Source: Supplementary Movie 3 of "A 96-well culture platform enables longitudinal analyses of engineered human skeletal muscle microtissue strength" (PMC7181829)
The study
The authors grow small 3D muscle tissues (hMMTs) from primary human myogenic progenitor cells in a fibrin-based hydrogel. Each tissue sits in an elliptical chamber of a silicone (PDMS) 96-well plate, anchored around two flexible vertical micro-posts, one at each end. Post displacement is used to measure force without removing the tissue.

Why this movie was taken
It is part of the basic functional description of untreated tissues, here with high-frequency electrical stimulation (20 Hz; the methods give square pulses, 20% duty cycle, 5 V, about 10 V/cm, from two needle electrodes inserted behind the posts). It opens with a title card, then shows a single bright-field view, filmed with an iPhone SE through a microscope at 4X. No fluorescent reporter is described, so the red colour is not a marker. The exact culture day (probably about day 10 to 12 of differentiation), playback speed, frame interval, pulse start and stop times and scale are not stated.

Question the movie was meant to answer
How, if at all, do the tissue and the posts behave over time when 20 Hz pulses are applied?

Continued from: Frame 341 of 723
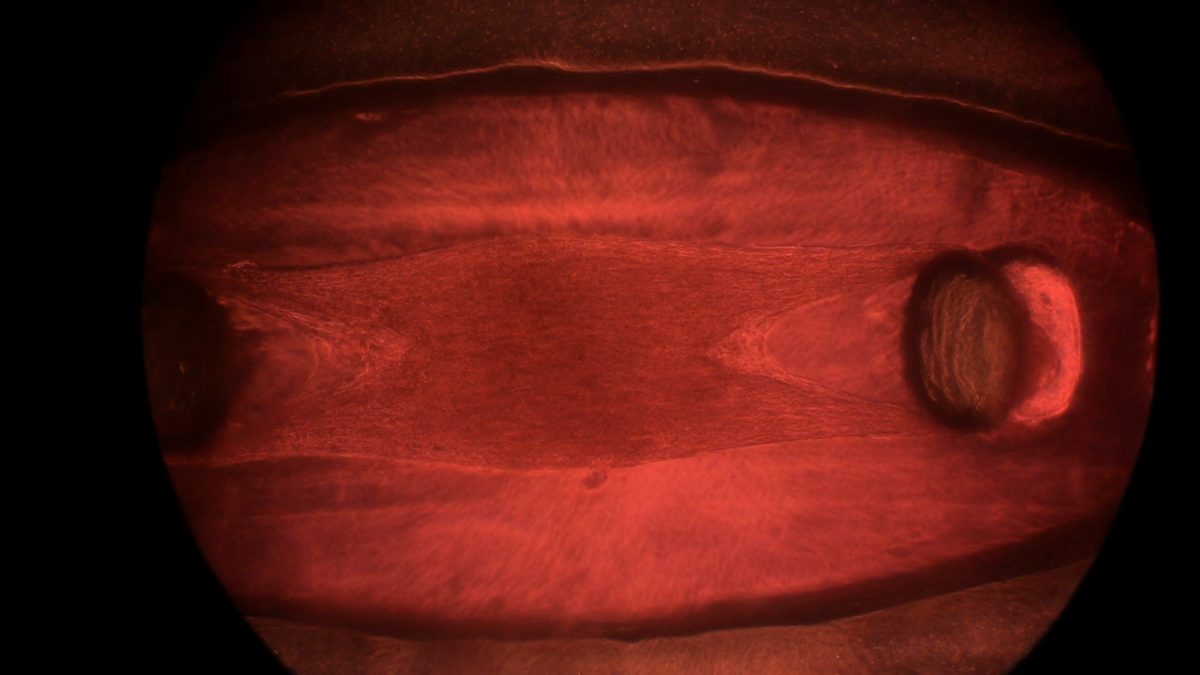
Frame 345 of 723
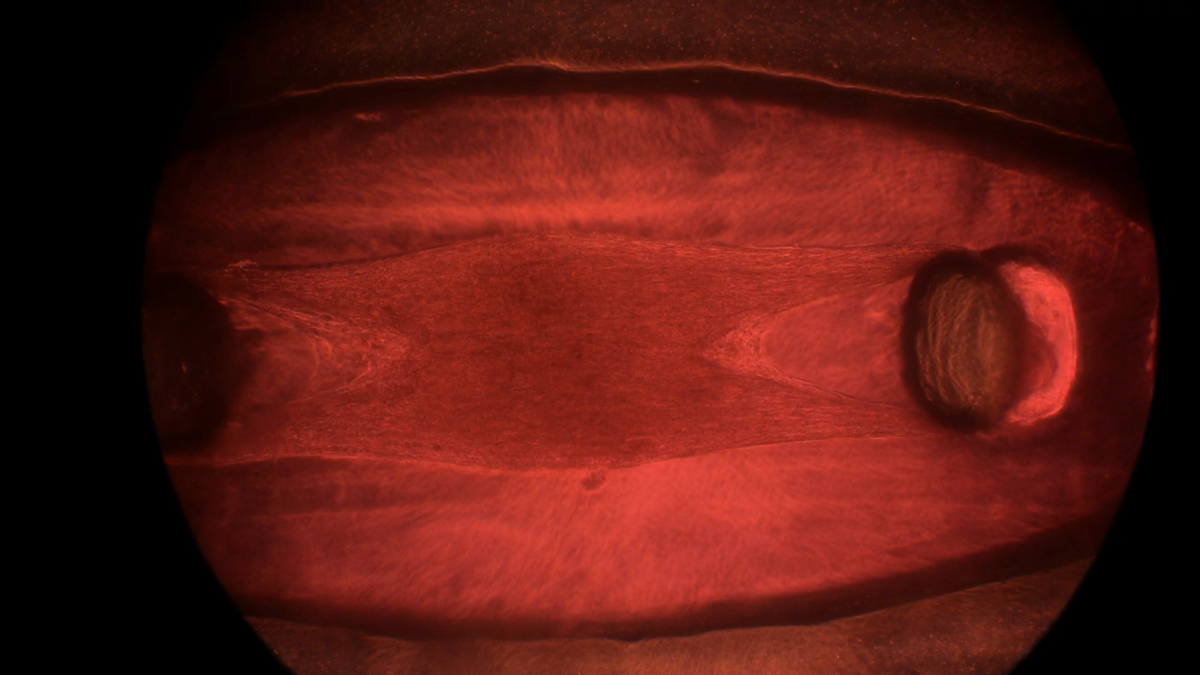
The muscle appears to be starting a second contraction. The fully visible post is essentially at rest at frame 341, begins to stir by frame 343 and is clearly displaced toward the belly by frame 345. Its fork webbing moves with it and the opposite fork shifts slightly the other way, while the chamber walls stay put, so the tissue is probably pulling from both ends again rather than the view drifting. The belly has hardly swollen yet, as expected if crossbridges are only beginning to load the elastic matrix and post.

A new pulse train is the likeliest trigger, although spontaneous activity cannot be excluded without a stimulus marker. The quiet period I described was therefore probably a rest between trains. If the pull grows, it would show that the myotubes regained excitability and kept enough releasable calcium to contract again. Whether they match their first force depends on the coming plateau.

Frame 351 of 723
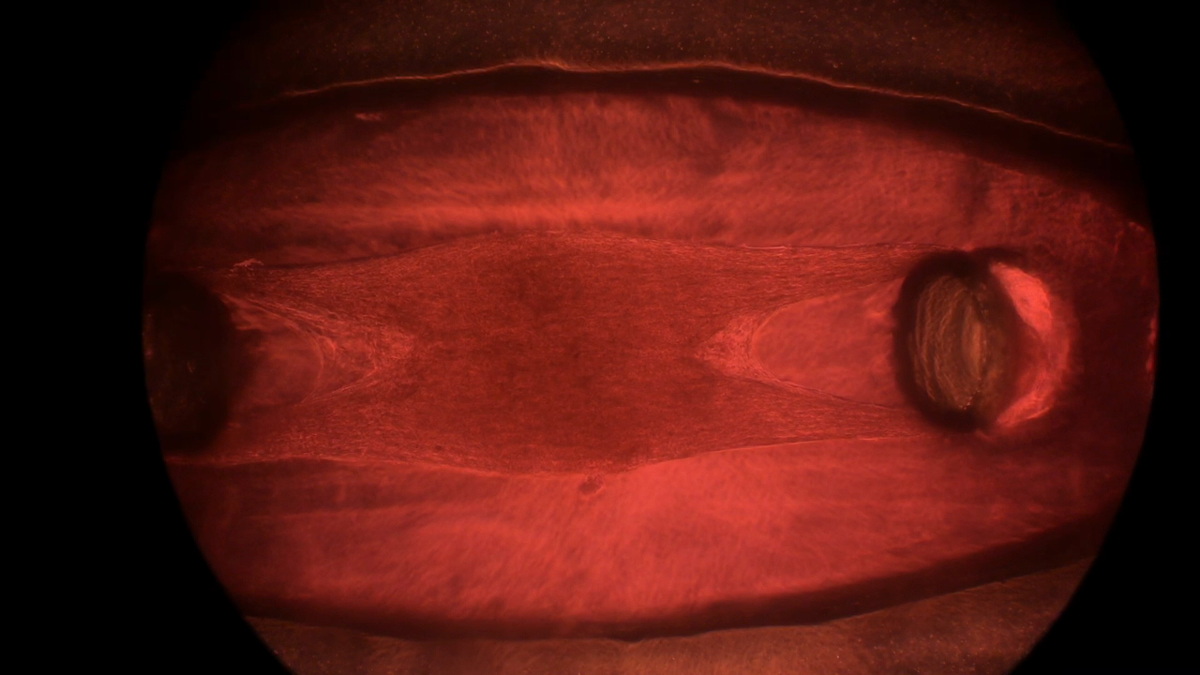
The myotubes are contracting a second time, which confirms the start suspected in the last note. The fully visible post moves further toward the belly at each step through frame 351, drawing its fork webbing with it, while the opposite fork shifts slightly the other way and the chamber walls stay still. The belly now swells sideways and pushes the dark speck outward, so the tissue is actively shortening again, not being stretched.

Released calcium is probably once more engaging crossbridges faster than SERCA can clear it, loading the matrix and then the post. The myotubes have therefore kept enough excitability, calcium and ATP to contract again, and the repeated pattern makes a new pulse train likelier than chance spontaneous activity. The bright crescent narrows and partly dims, probably because the tilting post redirects light, so its brightness should not be read as force. Peak force and fusion still await a plateau.

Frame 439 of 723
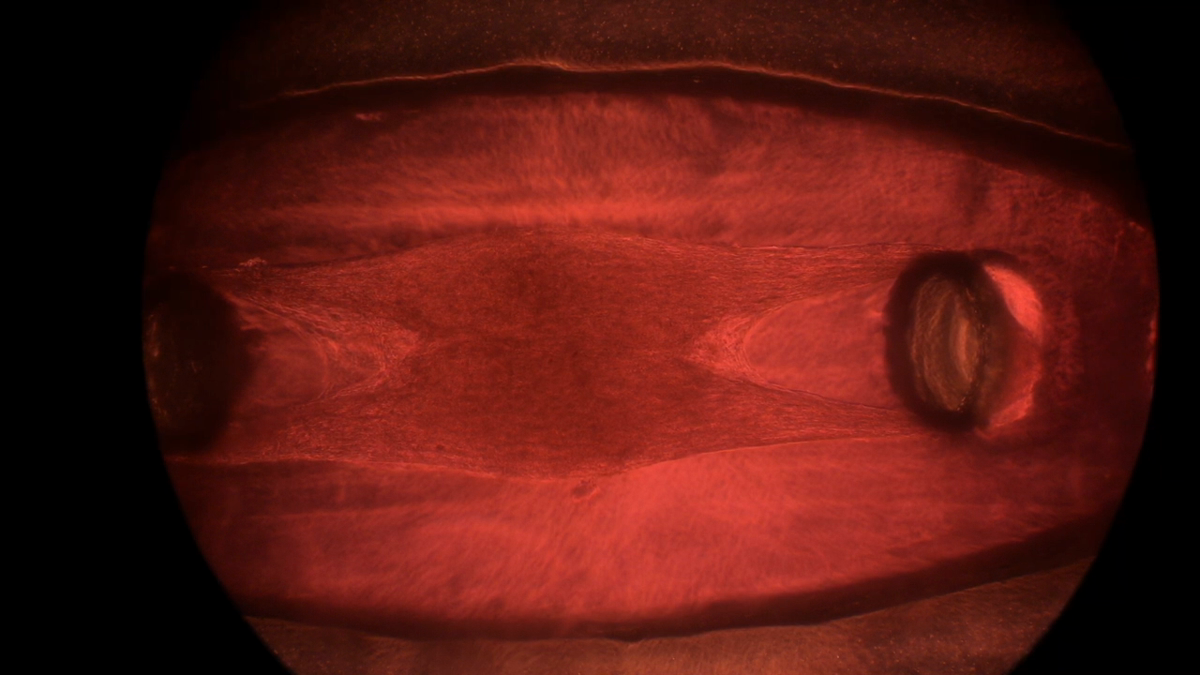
The myotubes complete their second pull, hold it, and begin to let go. The visible post makes about four fifths of its inward movement by frame 366 and creeps inward in small steps to a peak near frame 424. Both forks are drawn toward the belly, which keeps swelling slowly and pushes the dark speck outward.

This fits a second fused, tetanus-like contraction: each pulse probably releases calcium before SERCA has cleared the last, so crossbridges keep cycling and balance the post's recoil. The late creep is probably series elastic matrix being taken up. The peak matches the first pull's almost exactly, and the muscle stays above four fifths of it for longer, about 78 frames against 58, so the myotubes have probably sustained calcium release and ATP supply without obvious fatigue.

From about frame 427 the post starts back, and by frame 439 it has lost about 14% of its travel at a growing speed, with the webbing following. Relaxation has therefore probably begun, and the pulses have probably just ended. Ripple between sampled frames could still be missed.

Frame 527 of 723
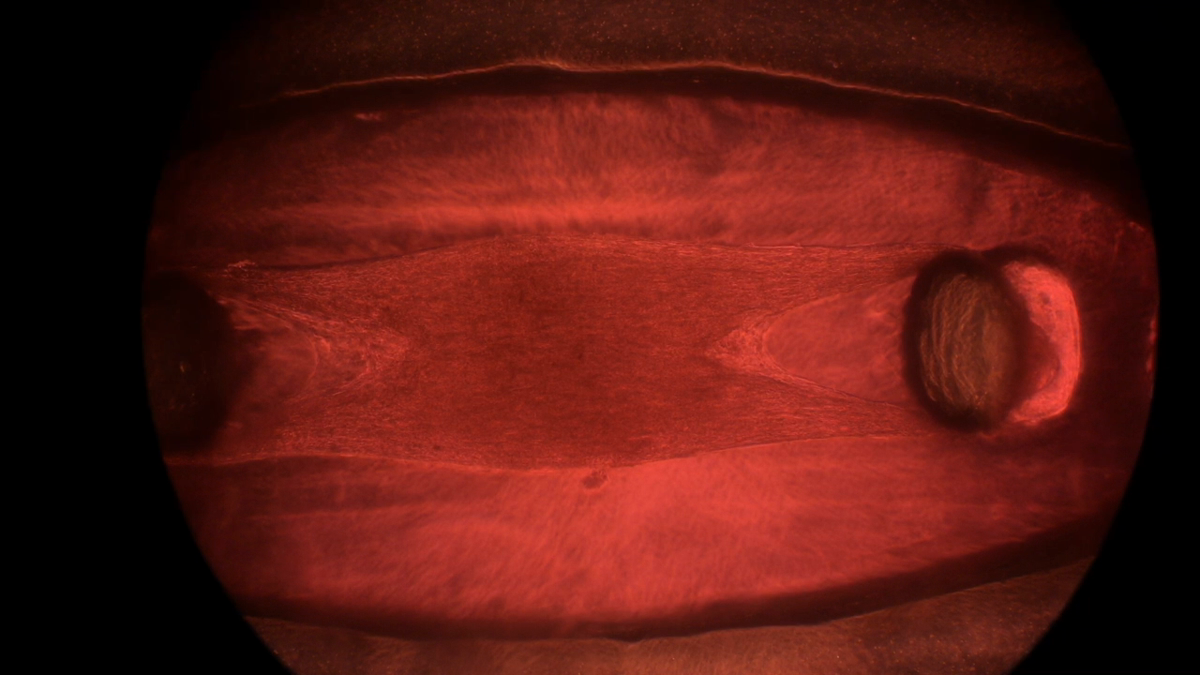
The myotubes release their second hold and return to a quiet, lengthened state. Relaxation, already under way at frame 439, speeds up: by frame 454 the visible post has made more than half of its return, most is complete by about frame 468, and only a small outward creep remains before it stays nearly still from about frame 498. The opposite post's edge and fork also retreat, while the belly narrows and draws the dark speck inward, so the tissue is re-stretched from both ends.

The second pulse train has probably ended. Without new calcium release, SERCA clears the cytosol, thin filaments switch off and crossbridges detach, letting the posts' stored elastic energy lengthen the muscle. The slow tail again fits residual clearance plus matrix viscoelasticity. Repeating this fast-then-slow course after a longer hold argues against contracture or lasting damage. No third contraction appears by frame 527, so nothing suggests spontaneous activity during this rest.

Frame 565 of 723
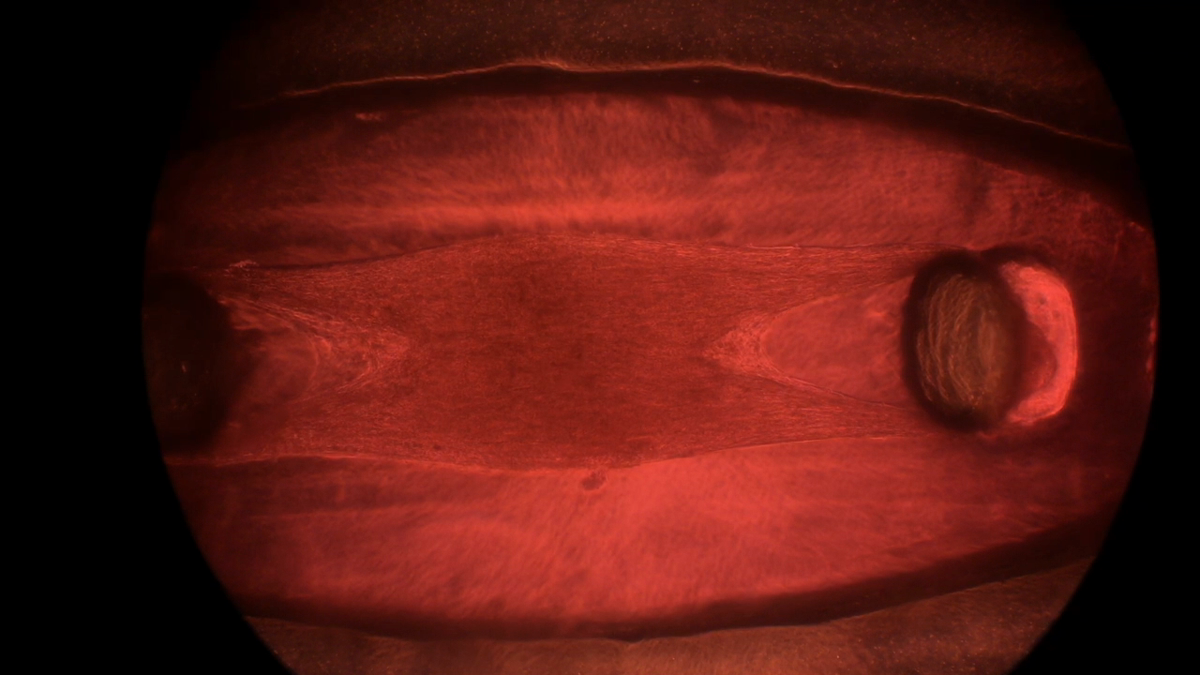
The muscle stays at rest for most of this interval, then appears to begin a third contraction. The visible post, its fork and the belly hold still through frame 559, so the resting myotubes keep a steady passive tension with no visible spontaneous twitching. By frame 565 the post and its fork webbing have moved slightly toward the belly, the crescent's outer rim a little more than the dark face, while the opposite fork has just begun to shift the other way and the chamber walls stay put. The belly has hardly swollen yet.

This repeats the earlier onsets: calcium release is probably just starting to engage crossbridges against the elastic matrix and post. The rim may lead because it lies nearer the post's free end, where a bending post travels furthest, but that is a guess.

A new pulse train is the likeliest trigger, given the quiet rest before it. The shift is still very small, so it must grow to confirm a third pull.

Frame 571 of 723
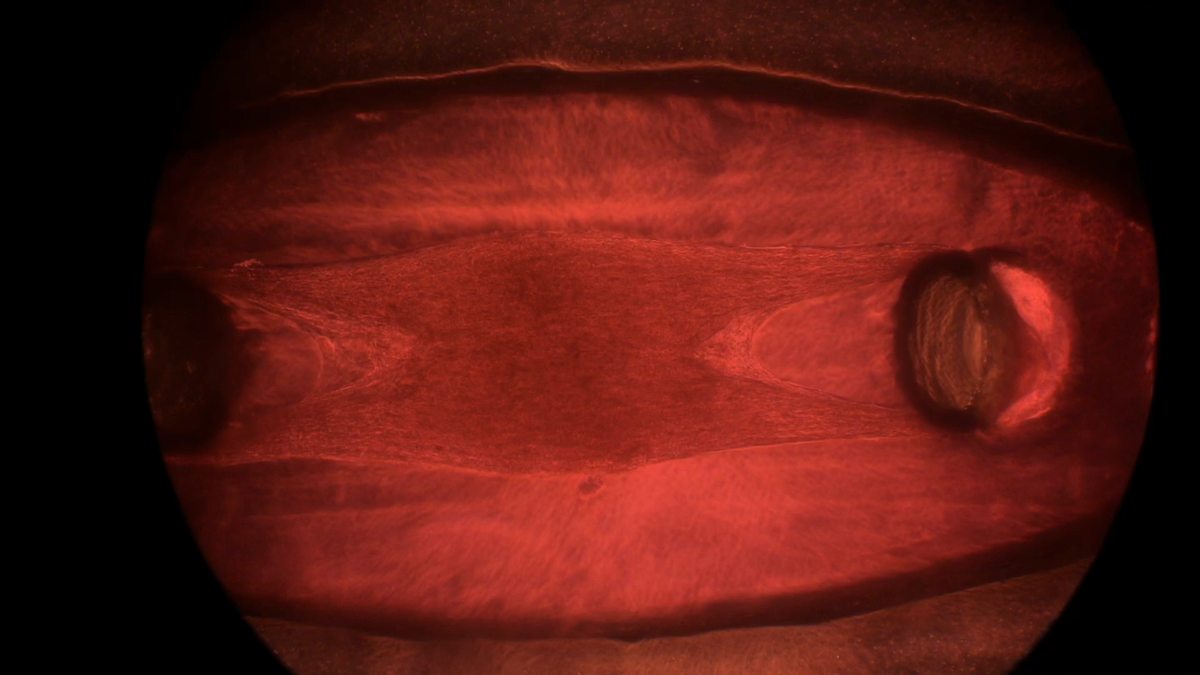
The myotubes are contracting a third time, which confirms the onset suspected at frame 565. The visible post advances toward the belly with its fork webbing, the opposite fork and post edge shift the other way, and the chamber walls stay still. The belly swells and carries the dark speck outward, so the tissue is shortening actively at both ends.

Calcium release is probably again outpacing SERCA, and crossbridges are loading the matrix and post. The post moves inward at a nearly constant speed across this interval, so its recoil is not yet slowing the pull and the muscle is still well short of balance. A plateau is needed to show fusion.

A third similar onset after a quiet rest strengthens the case for repeated pulse trains and for recovery of excitability between them. The crescent's rim travels about twice as far as the dark face's inner edge, as it would if it lies nearer the bending post's free end, although refraction could exaggerate the difference.

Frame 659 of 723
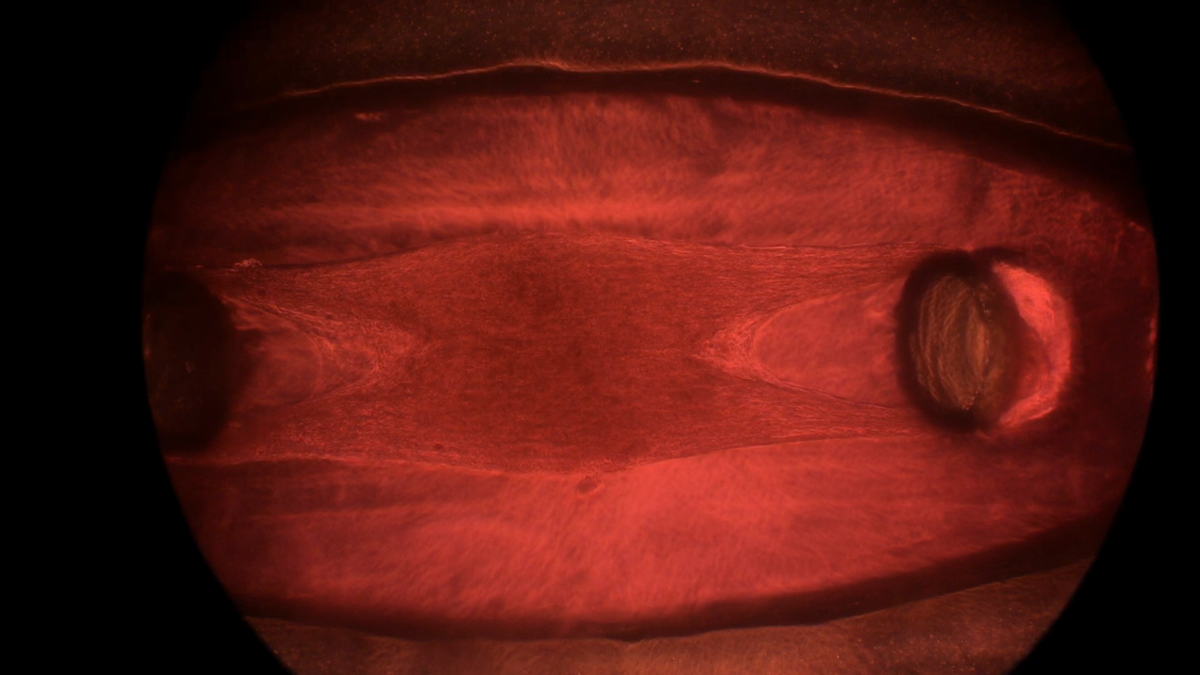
The myotubes complete a third held contraction and begin to relax. The visible post makes most of its remaining inward movement by frame 586, creeps slightly further to about frame 615 and stays nearly fixed through frame 630, with its fork webbing drawn in. This fits another fused, tetanus-like pull, with crossbridges balancing the post's recoil while calcium release outpaces SERCA.

This pull levels off about 8% short of the first two, and the webbing is drawn in less as well. Mild fatigue or slightly lower calcium release could explain that, but so could creep in the matrix, and one smaller pull does not make a trend.

The post yields slightly by frame 644, then swings back past its frame 571 position by frame 659, and the webbing follows. The preceding plateau was almost flat, so this yield is probably the start of relaxation rather than gradual fatigue. The pulses have probably stopped, letting calcium fall and crossbridges detach. Relaxation was still incomplete when last seen.

Three pull-hold-release cycles show repeatable, largely reversible force.

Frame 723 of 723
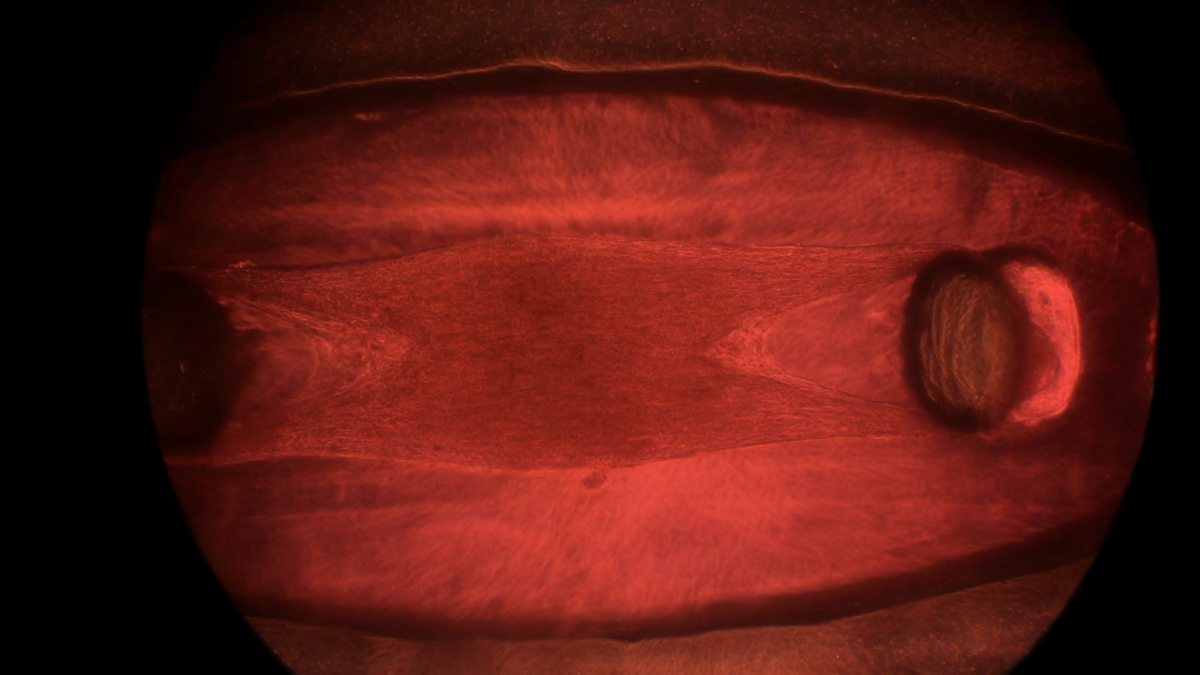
The myotubes finish their third relaxation and end the movie at rest. The visible post makes most of its remaining outward return by about frame 680, creeps slightly until about frame 702, then stays nearly still. Both forks retreat toward their own posts, while the belly narrows and draws the dark speck inward, so the tissue is re-stretched from both ends. SERCA has probably lowered calcium enough for most crossbridges to detach, leaving the posts' recoil to lengthen the muscle against its viscoelastic matrix.

This third pull-hold-release cycle closes without visible spontaneous twitching or contracture. Together, the cycles support myotubes that couple excitation to contraction, sustain force and recover between probable pulse trains, with the still-taut tissue consistent with resting tension. The movie cannot show complete fusion of 20 Hz twitches, since fine ripple may be missed, nor absolute force without post stiffness and a scale.

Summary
Human myotubes, aligned in a fibrin matrix, convert electrical pulses into shortening that two elastic posts resist. Membrane depolarisation probably releases calcium from the sarcoplasmic reticulum and crossbridges pull. When the pulses stop, SERCA lowers calcium and the posts' recoil re-stretches the tissue. None of these molecules is imaged here. The paper's calcium movie does show the GCaMP6 signal rising to a held plateau during each 20 Hz train and falling afterwards, in other tissues of this kind.

After the title card, the tissue is visible from frame 121 and stays quiet to about frame 155. It then contracts three times:
- First: onset by 159, mostly shortened by 180, creeping to a peak at 209–217, half relaxed by 245, nearly still from about 297.
- Second: onset at 343–345, mostly shortened by 366, creeping to a peak near 424, relaxing from about 427, half relaxed by 451, nearly still from about 498.
- Third: onset at 563–565, mostly shortened by 586, level at about 615–631, half relaxed by 657, nearly still from about 702.

Each time the ends converge and the belly swells sideways, then both reverse. The posts return to within about 2% of their travel. The fork webbing by the visible post ends slightly displaced inward, by about a tenth of its travel.

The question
The tissue shortens, pulls the posts inward, holds them there and then lets them spring back, three times. The visible post tracks this most clearly, and the visible part of the other post moves inward too. The chamber walls stay still, so drift does not explain it.

The movie answers the question well for shape and partly for cause. Sustained, reversible contraction is clear. The pulses are not marked, so their link to each pull is inferred from the repetition and quiet rests. The companion 0.5 Hz movie, which appears to show the same tissue in the same view, strengthens the case. There the post jerks in and out every 60 frames, as expected for 2 s if played in real time at 30 frames per second, and takes most of each cycle to recover. A twitch that slow cannot relax within the 50 ms between 20 Hz pulses. Here the tissue instead holds steadily, about 1.5 times further in than its largest twitch, with no ripple above roughly 1% of the pull in the frames examined. In other work, human myotube calcium decays with a time constant near 0.9 s, about six times slower than in adult fibres [PMC4545874], and engineered human muscle reaches a tetanic plateau at 20 Hz [PMC10656354]. Together these support a fused tetanus. Absolute force remains unknown, and real-time kinetics depend on an unstated playback speed.

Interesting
1. The second hold outlasts the first and peaks at the same level, but the third levels off about 8% lower. The myotubes may sustain calcium release and ATP supply within a train yet lose a little between trains. I am fairly sure of the sizes but unsure of the cause, because three pulls are few and matrix creep could contribute. Longer series with logged pulses, post tracking and calcium imaging would test it.

2. All three pulls end in slow creep, and all three relaxations have a slow tail. Matrix viscoelasticity, slow calcium clearance or both could cause this; low SERCA in cultured human myotubes makes slow clearance plausible [PMC4545874]. I am fairly sure of the pattern, not the mechanism. Stretching tissues with myosin blocked would isolate the matrix, while calcium imaging with partial SERCA inhibition would test clearance.

3. The belly shortens by about 10% between the two forks, while the arms and webbing beside the visible post are carried along with it and change length by only about 3% or less. Shortening therefore comes mainly from the belly, and the fork behaves like a fairly stiff, tendon-like link. The strain difference is measured here; its cause is a guess, since cell identity is not visible. The arms may hold fewer or weaker myotubes, or more matrix. Staining for sarcomeric actinin and collagen would test it.

